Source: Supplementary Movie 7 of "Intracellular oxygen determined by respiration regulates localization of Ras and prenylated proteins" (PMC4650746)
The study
The authors express fluorescently tagged prenylated proteins (proteins that carry a lipid anchor) in two human prostate cancer cell lines, LNCaP and PC-3. They change the oxygen supplied to the living cells and image where the proteins are by confocal microscopy.

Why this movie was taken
It is the time course for prelamin A/C, the precursor of the nuclear envelope proteins lamin A and C. LNCaP cells were transiently transfected with DsRed-prelamin A/C (red, the only channel shown) and kept on the microscope stage at 37 °C in 40% O2 and 5% CO2, above the oxygen level of room air. Single panel, laser confocal. The printed clock runs from 0 to about 6 h over 37 frames, so about 10 min per frame if evenly spaced. No scale bar is visible. The caption gives only the movie number; the identification rests on the text, the file order and the red label.

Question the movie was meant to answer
Where is the red prelamin A/C signal in the cell, and does its distribution or the shape it outlines change over time in 40% O2?

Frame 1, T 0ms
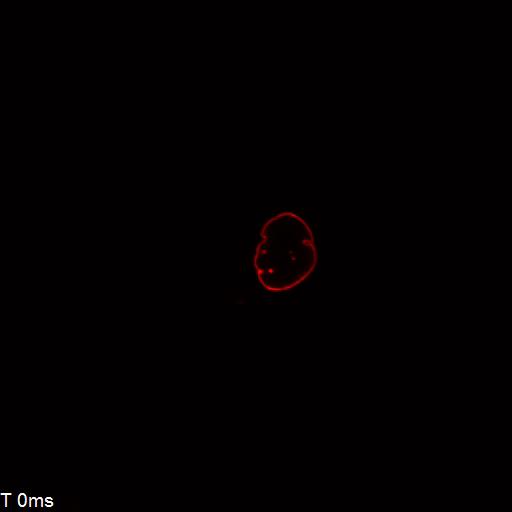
Lamins A and C build the lamina, a filament meshwork under the inner nuclear membrane that stiffens the nucleus and anchors chromatin. From other work, prelamin A receives a farnesyl lipid on its C-terminal CaaX motif, which helps bring it to the membrane; the protease ZMPSTE24 then removes the lipidated tail, leaving mature lamin A. Lamin C is never farnesylated. The farnesyl group comes from the mevalonate pathway, so the experiment asks whether 40% O2 alters where the protein sits or how the envelope is shaped. If the DsRed is N-terminal, as is usual, it would stay on after cleavage, so signal alone cannot separate precursor from mature protein.

At the start, this LNCaP cell is in interphase with an assembled lamina: DsRed-prelamin A/C forms a thin, continuous rim around a nearly dark nucleoplasm, so most detectable protein is already at the envelope. The lamina folds inward as a notch on one flank and a small loop on the other. A few foci lie inside the nucleus and one at the rim; they are probably cross-sectioned invaginations or lamin aggregates favoured by overexpression. Cytoplasmic signal is almost absent, apart from one faint speck outside the nucleus. Any untransfected neighbours would be invisible.

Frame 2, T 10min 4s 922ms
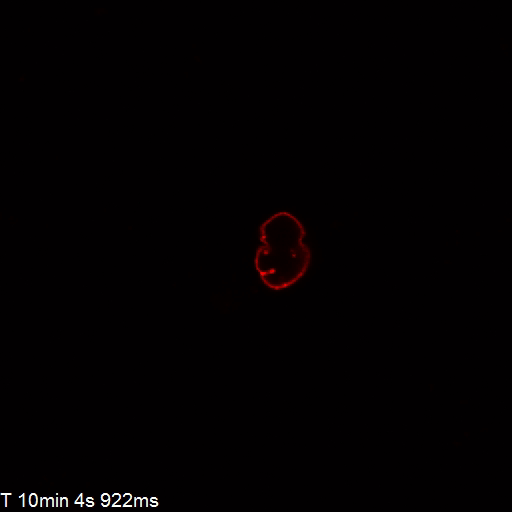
The section through the nucleus becomes two-lobed while its lamina stays assembled, probably because the optical plane now cuts a more folded level. The existing notch is deeper, and the loop opposite has given way to an open indentation, so there is a waist between the lobes. The section is about 15% smaller and narrower, though about as long. Several changes point to height rather than force: the rim on one flank is broader and more diffuse, as a sloping envelope would be, the interior is slightly hazier, and the cytoplasmic speck is no longer in view. Cytoskeletal pressing or a volume change could still contribute; new lamin synthesis is unlikely to reshape an envelope in 10 minutes.

One internal focus is now joined to the rim focus by a short strand, which favours a lamin-lined invagination over a free aggregate there. DsRed-prelamin A/C otherwise remains at the envelope, with no obvious release into nucleoplasm or cytoplasm, so this is not mitotic lamina disassembly. One interval cannot tie the folding to 40% O2.

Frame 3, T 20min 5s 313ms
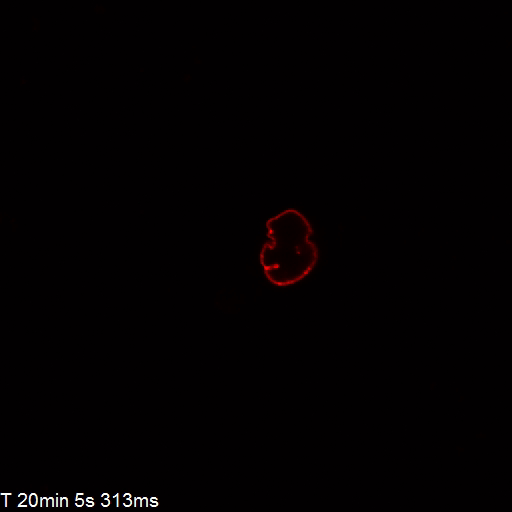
The folded lamina is holding its two-lobed form and crumpling further on the notched flank. The waist is about as narrow as before, and both lobes keep nearly the same size, so most of the narrowing came in the first interval. Above the notch, the envelope has drawn in beneath an angular shoulder, and the internal focus at the notch now looks continuous with the rim as a small fold. This supports reading that focus as infolded lamina. Local buckling fits a lamina with slack under uneven cytoskeletal load, though that force is a guess.

The strand in the lower lobe persists, as does the pair of foci opposite, so these are stable structures that travel with the nucleus. The opposite rim is crisper, so its earlier blur probably reflected envelope tilt or focus. The nucleus has shifted slightly, but without a reference, migration cannot be told from stage drift. DsRed-prelamin A/C stays at the envelope, with no visible redistribution.

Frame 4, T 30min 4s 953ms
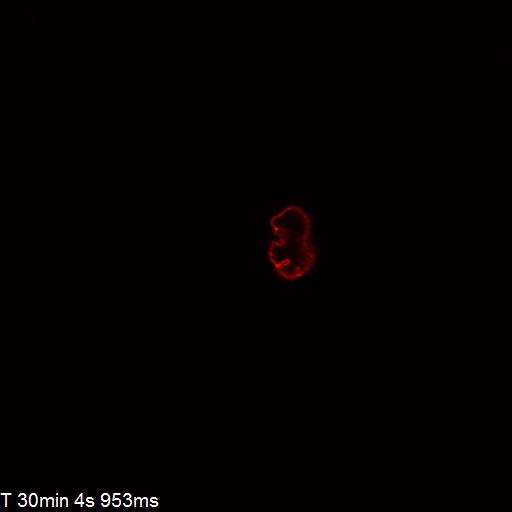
The notched flank now appears as several distinct lamin-lined pleats, most likely because the section has moved further into the folded part of the nucleus. The notch reaches inward as a convoluted pocket, and the waist is narrower again. In the lower lobe, the former strand has opened into a hairpin with two walls around a dark gap. That is strong evidence for a lamin-lined invagination, probably enclosing cytoplasm, rather than a solid aggregate.

The section loses about a fifth of its area in 10 minutes while keeping most of its length. Compression or volume loss could do this, but a plane near the top or bottom of the nucleus fits better: the opposite rim is broad and hazy, as a sloping envelope would be, and signal inside the outline about doubles, as expected when lamina above or below comes into view. The pair of foci cannot be picked out in that haze, and a focus near the lower rim cannot be matched to it securely. DsRed-prelamin A/C remains mainly at the envelope, and the haze need not mean release into nucleoplasm.

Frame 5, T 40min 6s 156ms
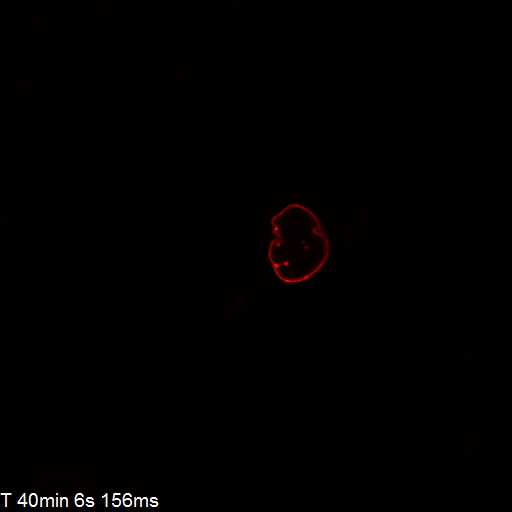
The nucleus again shows a broad section, with one thin, continuous lamina and about 96% of its starting area. The waist is gone, the small loop is back on the opposite flank, the paired foci have reappeared inside, and the faint speck in the cytoplasm is visible again. So many features matching the first frame, together with a sharp rim all round, suggest that the optical plane has returned to near its starting level and that most of the narrowing was a matter of section height.

Part of the folding was real, however. The notched flank keeps its angular shoulder and a pleated step with a bright rim focus, where there was only a simple notch at the start. The line joining the lower-lobe focus to the paired foci has also turned by roughly 10°, so the nucleus may have rotated slightly or tilted.

The hairpin now appears as a rim focus and a separate internal focus, as expected if a lamin-lined fold is cut at another height. The folds are therefore probably lasting three-dimensional features. DsRed-prelamin A/C remains at the envelope and the nucleoplasm is dark, so the earlier haze was probably tilted or out-of-focus lamina. No net redistribution in 40% O2 is evident so far.

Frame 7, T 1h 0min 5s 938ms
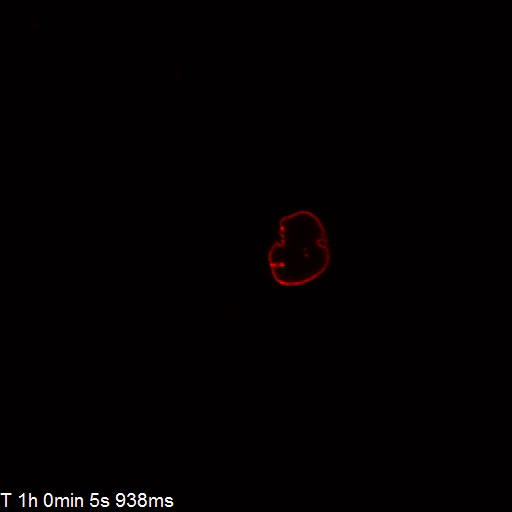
The nucleus is probably turning slightly in the cell while keeping its folded lamina. The opposite loop, the paired foci and the lower-lobe fold all shift their bearings in the same direction, by roughly 15° over 20 minutes, mostly in the first 10. This is opposite to the smaller turn between 0 and 40 minutes and slightly more than cancels it, so it may be rocking rather than steady rotation. Stage drift would not rotate these structures, although local deformation or a tilted section could mimic part of this. In other cells, microtubule motors bind nuclei through LINC-complex links across the envelope and help move them (PMC6357990); that mechanism is only a guess here.

The envelope is also changing locally. The notch widens into a step that narrows the upper lobe, the opposite loop becomes a nearly closed ring, and the lower-lobe foci join into a short bar, supporting a lamin-lined fold. A small plane change may contribute, since the speck outside the nucleus fades, but the rim stays thin and sharp. DsRed-prelamin A/C remains at the envelope and the nucleoplasm stays dark, so one hour in 40% O2 has not visibly redistributed it.

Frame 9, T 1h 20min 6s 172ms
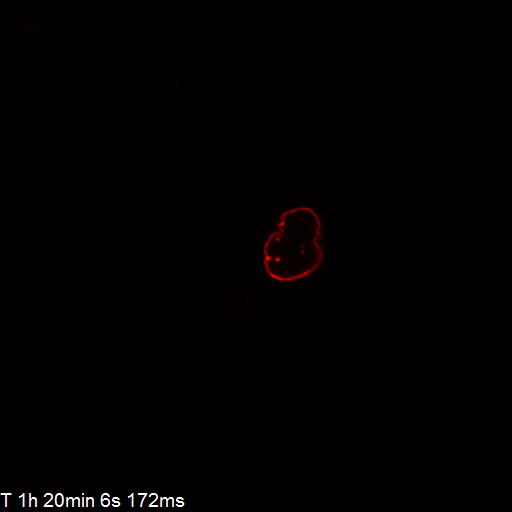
The nucleus is becoming two-lobed again as the fold opposite the notch opens. This fold stays a nearly closed ring for the first 10 minutes, then becomes an indentation facing the cytoplasm, narrowing the waist and upper lobe. That supports reading the ring as a lamin-lined pocket of envelope. Local pulling or pressing by the cytoskeleton could open it, but so could cutting the same groove at another height.

The evidence for a plane change is mixed: the paired foci persist and the rim stays sharp, yet the lower-lobe bar separates into two foci with a faint link, and a focus now lies just inside the notch, probably the tip of its fold. Real deformation and a small tilt may both contribute. The nucleus shifts slightly in each interval and turns by a further 5–8° in the same direction as before, almost all in the first 10 minutes, before the pocket opens.

DsRed-prelamin A/C remains at the envelope and its folds, and the nucleoplasm stays dark. The outline changes without visible relocation of the protein.

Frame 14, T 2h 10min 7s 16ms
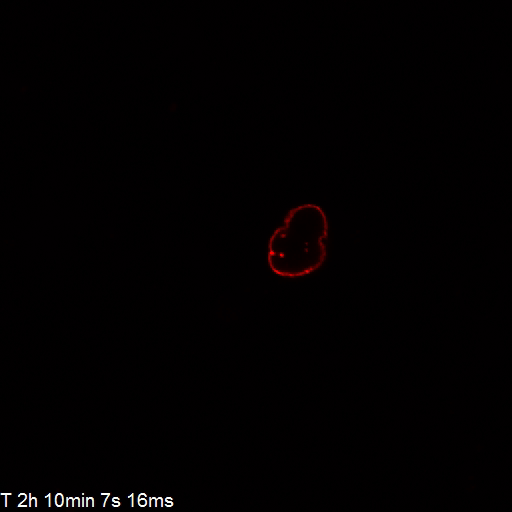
The nucleus settles into its two-lobed form, and its lamina keeps the same set of folds for 50 minutes. The indentation opposite the notch stays open throughout, so its opening now looks more like a lasting shape change than a passing shift in section, although a steady tilt could still contribute. The notch focus, the paired foci and the two lower-lobe foci keep nearly the same spacing and move together with the rim, as expected if they are anchored to one stiff lamina. The nucleus drifts slightly with at most a few degrees of turning; stage drift could explain the shift.

Only the crumpled envelope above the notch varies, and it alternates between pleated and smoother. It ends smoother, but with a broader, partly doubled rim, so the pleat has probably been cut at another height rather than ironed out.

DsRed-prelamin A/C remains at the envelope and its folds, with a dark nucleoplasm. After two hours in 40% O2, there is still no visible redistribution.

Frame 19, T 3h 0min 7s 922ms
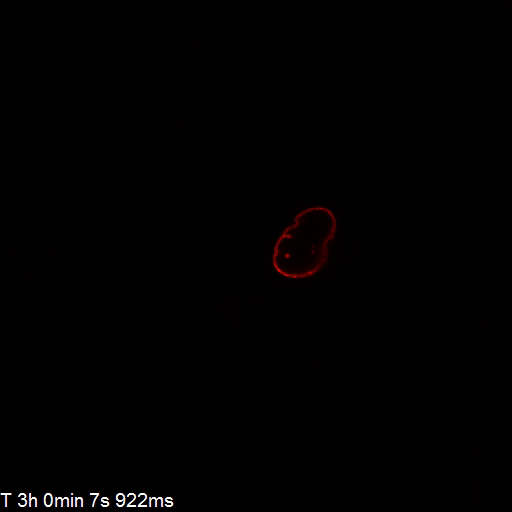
The nucleus is remodelling its folds while its two lobes persist. The lamin-lined notch fold now meets the envelope as a short inward bar, clear from 2 h 40 min, so the focus inside the notch was probably this fold cut across. The crumpled envelope above it becomes a cleaner, single-walled indentation, and the cleft on the opposite flank widens into a shallow concavity.

Part of this is probably tilt or a change in section height: the flank below that concavity turns broad and hazy, and the lower-lobe rim focus fades while its inner partner persists. The inner focus and the paired foci keep their spacing but turn by about 5°, and the upper lobe leans the same way, which fits slight nuclear rotation with some deformation. The opposite cleft was therefore less fixed than I suggested.

DsRed-prelamin A/C stays at the envelope and its folds. The rim is slightly dimmer, but bleaching or focus could explain that, and the nucleoplasm gains no visible signal after three hours in 40% O2.

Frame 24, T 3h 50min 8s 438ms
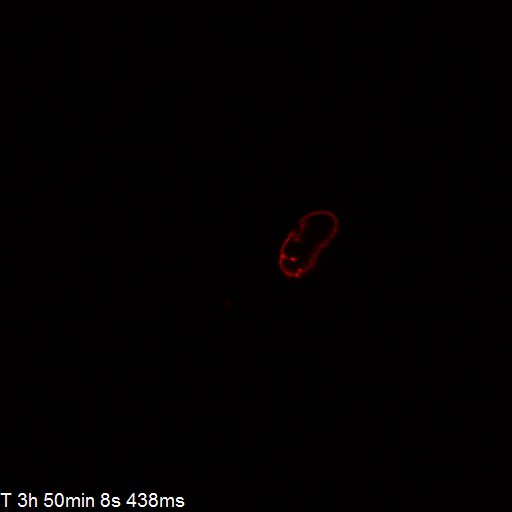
The nucleus first smooths and slims over 40 minutes, then its lamina appears crumpled within the final 10. After little change to 3 h 10 min, the lower lobe narrows and the paired foci vanish as the opposite flank comes to lie near their former place, perhaps because their fold now meets the envelope. The indentation above the notch flattens, leaving a nearly smooth, bean-shaped section by 3 h 40 min. The notch bar and inner focus persist, so that smoothing did not erase the folds.

The section then becomes smaller, the notched flank opens into a deep cleft, the lower rim puckers, and the inner focus regains a link to a rim focus. Sudden contraction or cytoskeletal loading could do this. A shift to a more folded level is at least as likely, because the 10–30 min sections looked similar and reverted, and a faint speck far outside the nucleus appears at the same moment. One frame cannot decide.

DsRed-prelamin A/C still marks the envelope and its folds, and the nucleoplasm remains dark; that distant speck is not evidence of release.

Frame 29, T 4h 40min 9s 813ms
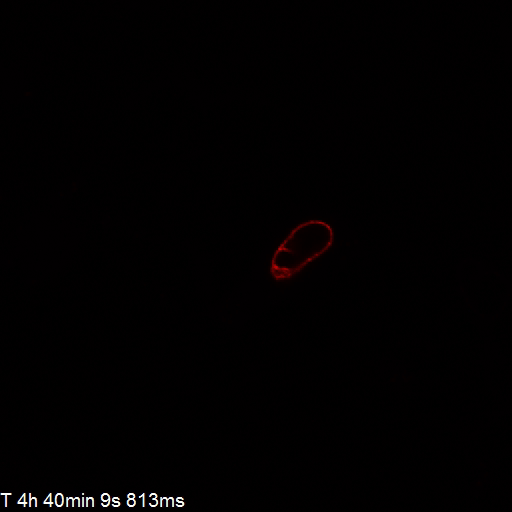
The nucleus goes on slimming as its lamina gathers into a folded cap at the lower pole and smooths along both flanks. The notched-flank cleft shrinks, partly returns by 4 h 10 min and is gone by 4 h 40 min, so that deep cleft did not last. The loss of section did: the area recovers only slightly at 4 h, then falls until it is about a tenth below its 3 h 50 min value and more than a fifth below its 3 h 40 min value. The opposite flank straightens, but the notch fold persists as an inward bar.

From 4 h 20 min, the inner focus and its link to the rim merge into a lamin-lined band across the lower pole, with a small mesh of signal beyond it. The fold has probably deepened or swung into the section as slack lamina gathered there. An obliquely cut pole could look similar, although the rim elsewhere stays sharp. The cap remains joined to the nucleus, so nothing shows a bud pinching off. The long axis also turns by roughly 10° and now lies nearly parallel to the elongated cell, whose faint cytoplasm extends as a tail beyond the cap. Forces aligned with the cell could both elongate and orient the nucleus, but none is visible.

DsRed-prelamin A/C still marks envelope and folds, with a dark nucleoplasm.

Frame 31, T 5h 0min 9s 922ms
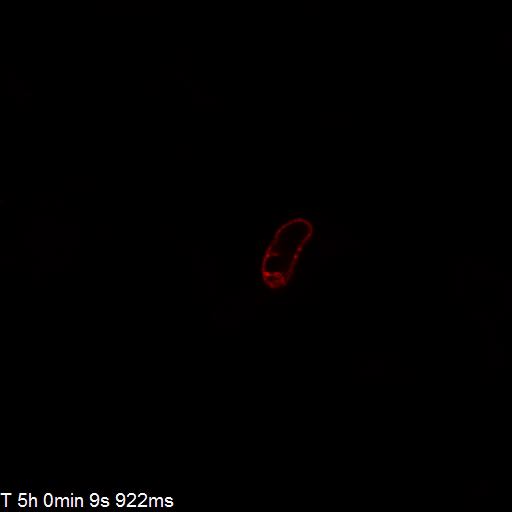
The nucleus swings back and bends as a unit, carrying its folded lamina with it. It barely changes until 4 h 50 min; then, within 10 minutes, its long axis and the notch bar swing the same way by roughly 15–20° and the flank opposite the notch becomes concave. This reverses the slow turn of the preceding hours and takes the nucleus out of line with the cell. The two rim foci on that flank stay as a pair but turn further, as expected if the envelope bends locally while the nucleus rotates. The nucleus also shifts toward its notched side by about a fifth of its length. Dim neighbouring cells show no comparable shift, so this is movement within the culture rather than stage drift. The cell's faint outline stays elongated, which favours the nucleus moving inside the cell. Uneven cytoskeletal loading is a plausible but unseen cause.

The upper lobe is narrower, to which a change of section height may contribute. The polar cap keeps its inner band and shows a more open mesh, which favours real lamin-lined folds over a briefly oblique cut. DsRed-prelamin A/C remains on envelope and folds, with a dark nucleoplasm; the rim looks dimmer and more beaded, but focus or bleaching could produce that.

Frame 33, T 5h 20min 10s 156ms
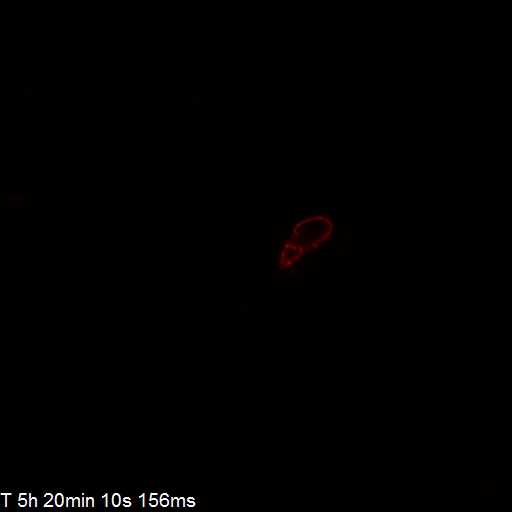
The nucleus swings back into line with the cell and its section narrows into two unequal chambers, with the lamina still assembled. The waist sharpens modestly by 5 h 10 min as the notch fold thickens into a wedge. The larger change comes in the next 10 minutes: the upper lobe rounds into an oval, the lower lobe shrinks to a small crinkled ring, and the section loses about a quarter of its area. Over the 20 minutes the long axis returns by about 20°, undoing the swing at 5 h, and the nucleus moves back away from its notched side while dim neighbours stay nearly in place. The ring is probably the space between notch fold and polar cap, with the fold now walling it off and the cap's mesh crushed into its tapered tip.

Localised cytoskeletal squeezing could do this, but a section through a narrower level probably contributes, since the neck and the pole are hazy. The neighbours look much the same, so the nucleus would have to move or tilt in depth by itself. Faint DsRed-prelamin A/C still bridges the lobes, so severing is not shown, though lobulation or budding is now more plausible than at 4 h 40 min. DsRed-prelamin A/C remains on the envelope without filling nucleoplasm or cytoplasm, which argues against mitotic lamina disassembly.

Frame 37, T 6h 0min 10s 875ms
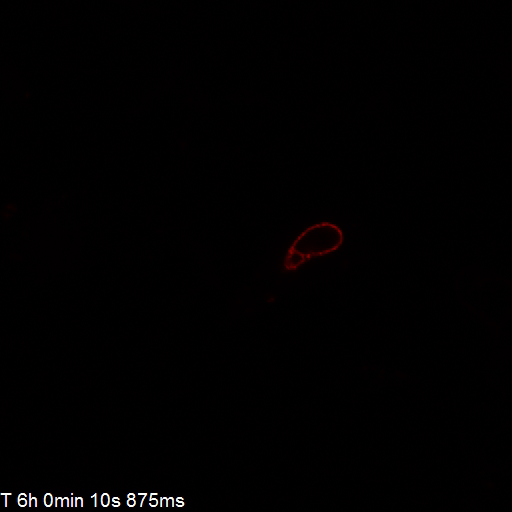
The nucleus loses its external waist and rounds into one large chamber with a small compartment still partitioned at the lower pole. The neck persists to 5 h 30 min, fills with a hazy mesh at 5 h 40 min, then gives way by 5 h 50 min to a smooth outline crossed by a thin lamin-lined septum, probably the notch fold. The section regains about a third of its area between 5 h 30 min and 5 h 50 min, then loses a little again as the small compartment shrinks; the large chamber is longer by 6 h. The two-chamber squeezing I described was therefore partly reversible or a matter of section height. Real relaxation and a return to a wider level both remain plausible, since the rim sharpens as the haze clears.

The partition persists, but one plane cannot show whether the compartments connect elsewhere. The long axis turns by roughly another 10° the same way and stays within about 5° of the cell's axis by 6 h. A faint speck beyond the pole, visible from 5 h 30 min, lies in the cytoplasmic tail, where similar specks have come and go since the start, so it is probably a cytoplasmic granule rather than a shed nuclear fragment.

Over six hours in 40% O2, DsRed-prelamin A/C stays on the envelope while nuclear shape changes; without a lower-oxygen control here, the cause is unresolved.

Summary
Lamins A and C form a meshwork under the inner nuclear membrane that resists deformation. From other work, farnesylation favours membrane contact of prelamin A before ZMPSTE24 removes the lipidated tail, although its role in targeting is debated because lamin C lacks the lipid yet reaches the periphery (PMC4916894). In this interphase LNCaP cell, DsRed-prelamin A/C already lines the envelope at 0 min, including a notch and a loop, with foci inside. The section looks deeply folded at 10–30 min but regains about 96% of its area at 40 min, so that episode was probably largely a change of section height, although a pleated shoulder at the notch remains. From about 1 h 20 min the nucleus is two-lobed, keeping the same folds to 2 h 10 min. It then slims, opens a deep cleft at 3 h 50 min, and by 4 h 40 min has straight flanks and a folded polar cap and lies nearly parallel to the elongated cell. It swings out of line and bends at 5 h, swings back with an external waist by 5 h 20 min, and by 6 h has one large chamber and a small lamin-bounded polar compartment. Cytoskeletal loading is a plausible but unseen cause.

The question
The movie answers this partly. The location is clear: DsRed-prelamin A/C sits at the nuclear envelope and its folds in every frame, with a dark nucleoplasm and little cytoplasmic signal (0 min, 2 h 10 min, 4 h 40 min, 6 h). Its compartment does not visibly change in 40% O2, although it is rearranged along with the folds. In other cells, blocking farnesylation makes overexpressed GFP-prelamin A clump in the nucleoplasm (PMC4916894); no such clumping develops here, but protein already processed before imaging would hide a late block. The outlined shape does change, from a broad notched oval to a narrow, partitioned nucleus. How much is real deformation is uncertain, because one optical plane also captures tilt and height changes, as 30 and 40 min warn. One bright cell without a matched lower-oxygen control cannot link any change to oxygen. The tag probably cannot separate precursor from mature lamin.

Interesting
First, the lower pole ends as a lamin-bounded compartment (5 h 20 min to 6 h). It could be a forming bud or a deep fold cut across; I am moderately sure of the partition, but not of budding. Z-stacks with a DNA dye and a soluble nuclear reporter, plus photobleaching, would show whether it holds chromatin and connects to the main chamber.

Second, the section loses a little over half its area by 6 h, gradually from about 2 h 30 min and with a sharp drop at 5 h 20 min. The cell's faint outline stays elongated and of similar size from about 2 h, so rounding of the whole cell is not supported; the nucleus could be losing volume, becoming taller, or sitting at another height. The smaller section is clear; the cause is not. Volume imaging with a cell-membrane marker and a viability dye, in 40% and lower oxygen, would separate these.

Third, the outline's long axis turns by roughly 45° overall and ends parallel to the cell, with an abrupt swing out and back around 5 h. Dim neighbours stay nearly in place then, so that swing is not stage drift, and active nuclear turning is likely. Imaging microtubules and actin, then disrupting each or the LINC complex, would test the force source. A neighbour with a very dim rim, about 2% as bright and probably a weakly expressing nucleus, also has an infolded outline in the later hours, so folding may not need high expression; untransfected cells would test this.

